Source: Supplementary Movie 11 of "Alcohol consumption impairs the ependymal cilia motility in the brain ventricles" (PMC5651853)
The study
The authors film motile cilia on ependymal cells lining the brain ventricles in fresh brain sections, sort them into three types by beating frequency and beating angle, and test whether ethanol, added to slices or given orally to rats, affects their beating.

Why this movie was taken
It is the control for type I cilia in the rat third ventricle (printed label: 3rdV_Type I_Control). Two-month-old Wistar rats received water by oral gavage for seven days; the brain was then dissected for imaging. A matching movie comes from ethanol-gavaged rats. Single panel, greyscale, label-free; the methods describe differential interference contrast with a 60x oil objective at 37 °C, so there is no fluorescent marker. Stated capture rate is 200 frames per second, and the file has 200 frames (about 1 s at that rate). The printed clock runs from 00:00 to 00:31 without units; read as minutes:seconds it does not fit that rate, so real timing is unsure. No scale bar is visible.

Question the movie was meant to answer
How do type I ependymal cilia of the third ventricle move in a water-treated rat, in beating frequency and angle?

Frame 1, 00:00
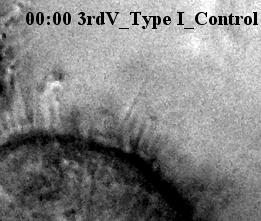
Ependymal cells line the third ventricle as a single sheet, and here their apical border is seen edge-on as the dense curved rim between brain tissue and the fluid-filled lumen. Each multiciliated cell carries a tuft of motile cilia. In such cilia generally, axonemal dyneins burn ATP to slide microtubule doublets past one another, and the anchored base turns that sliding into bending. A fast power stroke and a slower, more curved recovery stroke together push cerebrospinal fluid along the wall. Frequency reports mostly how fast the dyneins cycle, while beating angle reports how far the shaft sweeps, so the two can change independently. This water-gavaged rat supplies the baseline against which ethanol's effect on type I cilia will be judged.

At this instant the cilia stand in separate tufts, visible without label through refractive-index differences. One tuft rises nearly upright from the crest of the border, and another, farther along the curve, leans as a set of roughly parallel shafts, which suggests neighbouring cilia share an orientation. A small dark body sits at the tips of the upright tuft; it could be bent tips overlapping or debris caught there. A single frame cannot show whether the cilia are beating, nor which stroke they are in; blurred shafts could reflect rapid motion or lie out of focus.

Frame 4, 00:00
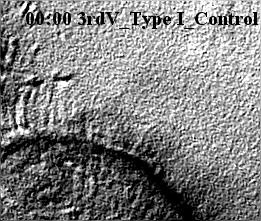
The ependymal cilia are beating: within a few frames the shafts in the tuft at the crest change pose while the cell border they are rooted in stays put, so the bending belongs to the cilia and not to a drifting slice. They stand fairly upright, then lean as nearly straight, parallel shafts toward the descending side of the border. Now their lower parts are closer to upright and their outer parts curve over, with the tips almost level. Neighbours bending alike suggests shared orientation and similar phase. Bending unequally along the shaft fits dynein sliding being switched on at different levels, as known from other motile cilia, but which pose belongs to the power stroke is not yet clear.

The dark body at the tips is more likely to be bent, overlapping cilia than debris, since similar dark segments now end the curved shafts. If the stated capture rate holds, these poses are only milliseconds apart. The tuft farther along the curve is now too faint to follow, and the sharper grain after the first frame probably comes from image processing.

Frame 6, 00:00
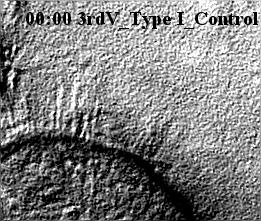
The ependymal cilia go on through the beat, unbending their outer parts: the sharply curved tips on the crest tuft first relax into gentle arcs, then those shafts drop out of view. By the end, straighter, nearly upright cilia stand farther along the border, with shorter-looking ones beyond them leaning toward the descending side. Each cilium is anchored by its basal body, so visible shafts with roots at new places along the border must be different cilia, not one tuft that has travelled.

That weakens my earlier suggestion of similar phase: cilia close together may match, but those farther along seem to be at other points in the cycle. Such offsets could come from hydrodynamic coupling, as in the metachronal waves of other ciliated epithelia, but so few frames cannot establish a wave. DIC contrast also varies with shaft angle, so cilia can fade simply by turning. Power and recovery strokes, frequency and full beating angle remain unresolved.

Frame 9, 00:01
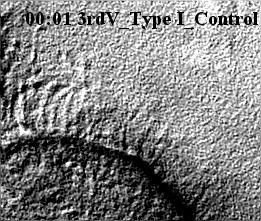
The ependymal cilia at the crest return to the bent part of their cycle. Where a few straight, upright shafts stood, one shaft first shows a sharp kink in its outer half. Several neighbours then appear with near-upright lower parts and tops arching toward the descending side. This is the same pose, bent the same way, as the crest tuft held earlier, so it supports a repeating beat with a shared bending plane, probably set by aligned basal bodies.

The pose recurs about six frames after I last described it. At the stated capture rate that would be roughly 30 beats per second, but these may not be the same shafts, and sparse sampling could hide a faster beat.

Farther along the border, shorter-looking cilia stand nearly straight while the crest cilia are arched, further evidence for phase offsets between patches. Dark segments again lie on the bends, making trapped debris less likely. Power and recovery strokes remain unassigned.

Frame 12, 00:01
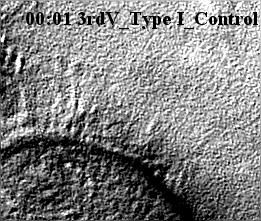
The ependymal cilia at the crest leave the arched pose and straighten again. The arch first persists, with outer parts laid over toward the descending side above upright lower shafts. It is then gone by the next frame, replaced by a few short upright segments farther along the border, and finally by faint, nearly straight shafts lower down beside the crest. This order, arch then loss then straighter cilia farther along, matches the earlier pass, which strengthens the case for a repeating beat with patches offset in phase.

The abrupt loss suggests that the beat has uneven speed, although a shaft turning out of DIC contrast or focus would look similar. My tentative reading is that the arch is the recovery stroke, its tips lagging as the bases swing back, and that the straighter shafts belong to a power stroke toward the descending side. No single cilium can be followed through both, so stroke direction, frequency and full beating angle stay open.

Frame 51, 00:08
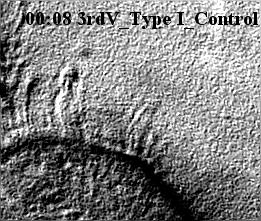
The ependymal cilia are still beating after many cycles, and neighbouring tufts keep different rhythms. In the crest tuft, long shafts bowed away from the descending side return about every six frames, near 34 beats per second at the stated capture rate. In the next tuft, just past the crest, strongly laid-over tips return about every three frames, near 64 per second, with no clear component at half that rate, so this is not one beat counted twice. The patch farther along is slower, near 28 per second. Neighbours that differ almost twofold are not held to one shared rhythm; each probably sets its pace locally, through its own dynein activity or signalling.

The crest tufts and the patch farther along all bend toward the descending side, which fits a polarity fixed by anchored basal bodies, while ongoing movement implies that the dyneins still have ATP. The tissue beneath trembles near 19 times per second by about 2% of a shaft's length, probably preparation vibration and far too little to explain the sweeps.

Pale fragments and small particles appear in the lumen, consistent with moving fluid, but flow direction is not secure. Three samples per beat cannot resolve the fast tuft's strokes, and full beating angle remains unmeasured.

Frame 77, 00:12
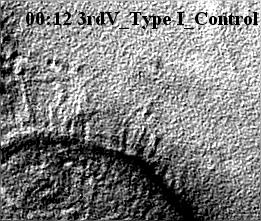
The ependymal cilia are in the same state as before, and each tuft keeps its own rhythm. Cells at the crest still beat strongly from a border that has not drifted, and their shafts bend toward the descending side, so basal anchoring and the ATP supply to the dyneins appear intact.

In the crest tuft, long shafts bowed away from the descending side give way to hooked shafts, then shorter upright ones, and fade before the long shafts return. This takes about six frames, near 33 beats per second at the stated capture rate. The tuft just past the crest still lays its tips over about every three frames, close to 63 per second, so it completes nearly two beats for each one of its neighbour. The two rates therefore belong to different cilia. Upright lower shafts with trailing tops remain compatible with a recovery stroke, but not proof.

Several nearly upright cilia now stand out farther along the border while crest shafts are faint. That patch was barely visible at the previous fading, as expected if its own rhythm, near 32 per second here, lets its phase slip against the crest; changing focus may contribute.

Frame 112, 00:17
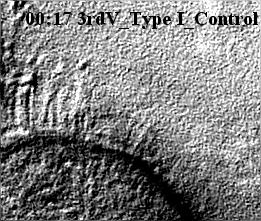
The ependymal cilia keep their active beat across many more cycles, with the same bending direction, and the crest tuft has quickened slightly. Its long shafts now return about every five to five and a half frames, near 37 beats per second at the stated capture rate against 33 to 34 before. The tuft just past the crest continues near 62 and the patch farther along near 32, so the change is local and not a shift in the recording's timing. A small rise in dynein cycling or a lighter fluid load could cause it.

The crest tuft gives its clearest cycle. Long shafts bow away from the descending side, lean toward it, then hook over; the hooked shafts become shorter and upright, fade, and return extended on the far side. That order suggests a power stroke toward the descending side, followed by a recovery in which the bases go back first and the bent tips trail, as in other motile cilia. Individual shafts are still not followed through the whole beat.

Beyond the cilia, a small dark particle moves steadily away from the crest, toward the descending side, over about four frames. This first directional hint of flow agrees with a power stroke that way. The patch farther along stands out at varying crest poses, as its slower rhythm predicts.

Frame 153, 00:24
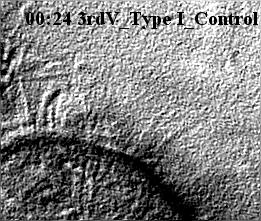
The ependymal cilia have not visibly changed state: each tuft still beats with the same bending direction, so dynein activity and basal anchoring appear intact. Long arched shafts in the crest tuft recur about every five to six frames, near 37 beats per second at the stated capture rate, keeping its slightly quickened pace. The tuft just past the crest still beats near 64 per second and the patch farther along near 30.

The order within the crest beat is repeated: long arches come before the hooks, the hooked shafts become upright with only the tips bent, fade, and return as long arches. Movement of the bend toward the tips suits a recovery stroke, so the faded phase is probably late recovery and not the power stroke.

Beyond the cilia, two pale fragments, one after the other, shift away from the crest, toward the descending side, before they disappear. They move the same way as the earlier particle, strengthening the case for fluid flow in the direction of the proposed power stroke, though fragments could also drift out of focus and other cilia may drive that flow.

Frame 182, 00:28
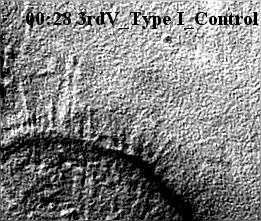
The ependymal cilia have kept the same active state through many more cycles, with the bending still toward the descending side and no sign of rundown. In the crest tuft, long arched shafts, then strong hooks, then faint upright shafts each recur about every six frames, near 34 beats per second at the stated capture rate, so its earlier quickening has reversed. The tuft just past the crest keeps laying its tips over about every three frames, still above 60 per second.

The sequence supports the stroke assignment. Long shafts first bow away from the descending side, then lean toward it within a frame or two, a candidate power stroke. Their tops then hook over while some lower shafts tilt back, as expected if recovery begins at the base and the tip trails. Shaft identity is still uncertain.

The patch farther along stands out around the hooked phase of both crest cycles and is weak when the crest shafts are long. Its phase offset therefore looks steadier here than before, probably because its rhythm, near 33 per second, is now close to that of the crest. Full beating angle remains unmeasured.

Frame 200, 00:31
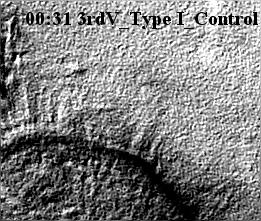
The ependymal cilia end the recording in the same active state, with the same bending direction and no sign of rundown. A long crest shaft bowed away from the descending side appears, and the same pose returns six frames later, about 33 beats per second at the stated capture rate. The tuft just past the crest still runs at nearly twice that, near 62 per second.

Both crest cycles run in the same order: the bowed shaft gives way within one frame to outer parts leaning toward the descending side, then hooked tops above near-upright bases persist for a few frames. The current frame catches the faint, upright phase. A quick lean followed by a longer hooked phase supports the power- and recovery-stroke assignment, although the shafts still cannot be tracked individually.

The patch farther along is weak at one crest lean but shows long leaning shafts at the next. Its rhythm, near 30 per second, has again fallen behind that of the crest, so the offset slips. This control therefore supports sustained, fast beating at a pace that differs between tufts, but full beating angle of a single cilium remains unmeasured.

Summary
Ependymal cells of the third ventricle anchor tufts of motile cilia at their apical border. In such cilia generally, dynein-driven microtubule sliding bends the shaft and moves cerebrospinal fluid. Here the cilia beat from clock 00:00 to 00:31 (about 1 s at the stated capture rate), without visible rundown, over a border that trembles slightly near 19 times per second but does not drift. Neighbouring tufts keep different rhythms: the crest tuft near 34 to 37 beats per second, the tuft just past the crest near 63, and the patch farther along near 28 to 33.

The crest tuft repeats one order: long shafts bow away from the descending side, lean quickly toward it, hook over, become upright and fade. The lean is probably the power stroke and the longer hooked phase the recovery. Averaging many cycles supports this, but no single shaft was followed. The constant bending direction fits basal bodies with fixed polarity.

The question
For frequency, the movie answers well if the 200 frames per second rate holds; the printed clock does not fit it. The movie legends define type I as at least 60 Hz and at most 90 degrees. Only the tuft just past the crest, near 63 per second, meets that frequency limit. The kymograph line crosses the slower crest tuft, so it misses this rhythm. The slower tufts fall mainly in the legends' type II frequency range, and the crest rate is close to the 36 Hz mean reported for rat ependymal cilia at 37 °C (PMC3555703). The field therefore seems mixed.

For angle, the averaged crest tuft swings by roughly 40 degrees between its bowed and leaning poses. That is a rough tuft-level value, and extremes may be missed. The fast tuft has only about three frames per beat, and I give no angle for it. This control alone cannot show a treatment effect.

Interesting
1. Adjacent tufts beat at rates differing almost twofold, and the patch loses about five beats on the crest over the movie. They are not phase-locked. Differences in dynein activity or signalling may outweigh weak hydrodynamic coupling; in Volvox, closely spaced flagella with different intrinsic rates can lock (PMC4113993). I am confident of the different rates, not of the cause. Faster imaging and a more viscous medium could test coupling.

2. A particle at 00:12 and fragments near 00:18 and 00:22 to 00:23 moved toward the descending side, matching the proposed power stroke. The cilia may drive local flow that way. Confidence is moderate for direction and low for cause. Tracking beads beside beating and arrested cilia would test it, and basal-foot orientation would check polarity.

3. The crest tuft quickened from about 34 to 37 beats per second in mid-movie, then returned, while the fast tuft stayed near 63. Its own dynein activity or load may fluctuate. I am moderately sure of the change, but it spans few cycles. Longer recordings with calcium imaging would show whether it is regulated.

